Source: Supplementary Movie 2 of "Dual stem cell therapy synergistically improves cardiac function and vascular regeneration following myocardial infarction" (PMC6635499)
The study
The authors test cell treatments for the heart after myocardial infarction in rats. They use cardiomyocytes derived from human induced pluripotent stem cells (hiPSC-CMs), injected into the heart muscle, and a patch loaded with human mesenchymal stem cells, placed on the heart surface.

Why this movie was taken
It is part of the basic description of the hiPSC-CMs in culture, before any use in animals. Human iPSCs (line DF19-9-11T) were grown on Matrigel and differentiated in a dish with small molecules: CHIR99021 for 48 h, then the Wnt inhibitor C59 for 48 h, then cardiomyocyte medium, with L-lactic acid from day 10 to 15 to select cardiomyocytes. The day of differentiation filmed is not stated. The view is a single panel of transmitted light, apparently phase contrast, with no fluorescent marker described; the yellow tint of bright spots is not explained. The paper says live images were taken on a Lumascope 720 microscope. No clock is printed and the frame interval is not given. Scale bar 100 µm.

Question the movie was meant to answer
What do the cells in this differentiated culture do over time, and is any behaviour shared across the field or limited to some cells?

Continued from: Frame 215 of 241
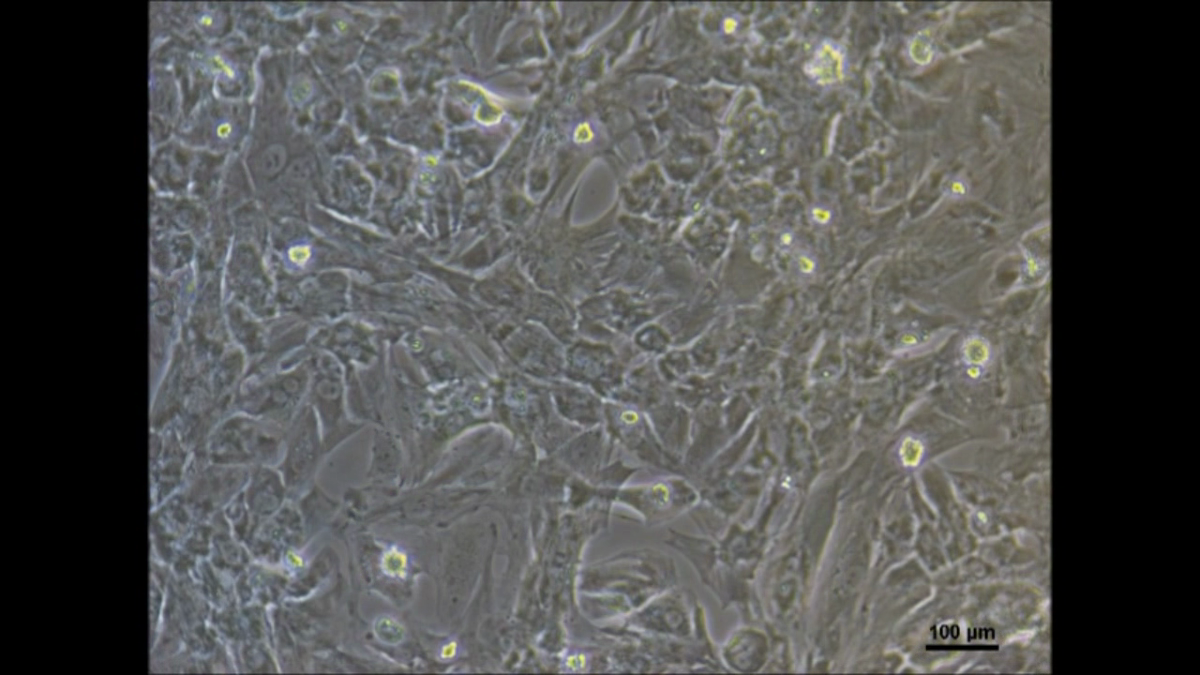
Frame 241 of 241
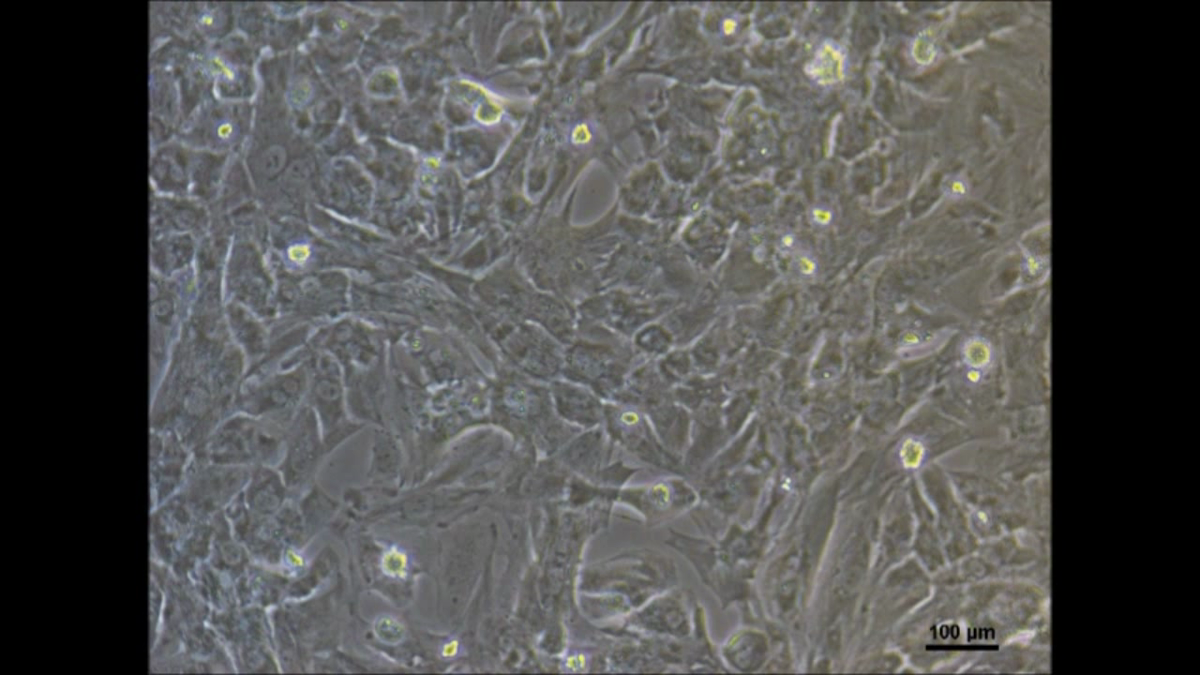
The sheet completes another beat and ends the movie relaxed. The body beside the oval gap is drawn toward the granular cells beyond it at about frame 227, holds there for several frames, eases back from about frame 233, and by frame 241 lies about 3.5 µm out; bodies over and beyond the cluster have moved the other way. This contraction keeps the 16–17 frame period, so automaticity and relaxation have lasted throughout the recording.

The rest of the culture follows the same beat. The body over the strand across the gap is pulled and released by about 2 µm, the paired bodies on the outer edge by about 3 µm, and the body at the lower edge by about 3.5 µm, releasing slightly later than the one by the gap. The strand may be tugged passively or be shortening itself. The flat cell with the clear nucleus moves by about 0.5 µm, and the spread cells lower down less.

The gap and cell borders persist. The movie therefore shows regular beating shared across the field, with still islands of flat cells; it leaves cell identity, electrical coupling and true rate unresolved.

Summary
This culture holds human cells that beat spontaneously, almost certainly cardiomyocytes, pulling on a mixed sheet that springs back after each pull. The sheet starts drawn in at frame 1, relaxes by about frame 7, rests until frame 12, and contracts again from frames 13–15. Fifteen drawn-in phases are visible, including the one under way at frame 1, and they recur every 16.4 frames with no irregularity larger than the two-to-three-frame refresh of the image. The layer ends relaxed at frame 241.

Contraction is the shorter phase, about 6–7 frames by the oval gap. Pulls of about 2–4 µm keep the same size from first beat to last, and the tissue returns to nearly the same positions, so strain is recovered without visible remodelling. Calcium-triggered sarcomere shortening, then calcium removal and elastic recoil, probably explain this, but neither calcium nor voltage is imaged.

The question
The movie answers clearly for motion. Rhythmic contraction and relaxation are shared across the field: compare drawn-in frames 1, 50 and 183 with relaxed frames 10 and 241. Granular cells on both sides of the oval gap, the strand, the outer edge, the lower granular clusters and the tissue at the lower edge all move on one period. The exceptions are islands: the flat spread cells beside the lower bare areas, and the flat cell with the clear nucleus near the strand, move by about 0.5 µm or less while neighbours move several times as far. Motion alone cannot say which cells shorten and which are pulled, whether still cells are excited, or what the beat rate is without a frame interval.

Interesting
First, patches nearly a millimetre apart share one rhythm around bare gaps and still cells. Gap-junction coupling is the likeliest cause, and mechanical pulling alone the main rival. In cultured networks, fibroblasts can link two groups of cardiomyocytes into one rhythm, with slower conduction (PMC3123623), so non-muscle cells might also be relays here. I am confident of the shared rhythm, but not of its cause. Calcium or voltage imaging, with carbenoxolone to block gap junctions or a laser cut between groups, would separate these.

Second, the patches do not move in perfect step. Some granular cells beyond the gap and in the lower strand-side cluster begin first, then swing back past their resting position while others are still drawn in; the body at the lower edge pulls in and releases one to three frames later. This order holds when all beats are compared. A conducted wave, unequal contraction times, or a tug of war between stiff and weak patches could produce it. Calcium imaging at a higher frame rate, together with traction-force microscopy, would tell excitation order from mechanical order.

Third, the flat cells stay nearly still while their neighbours pull. They may be surviving stromal cells or weak, firmly anchored cardiomyocytes; this is a guess from shape. Staining for cardiac troponin T and vimentin after filming, plus calcium imaging, would show whether they are muscle and excited.

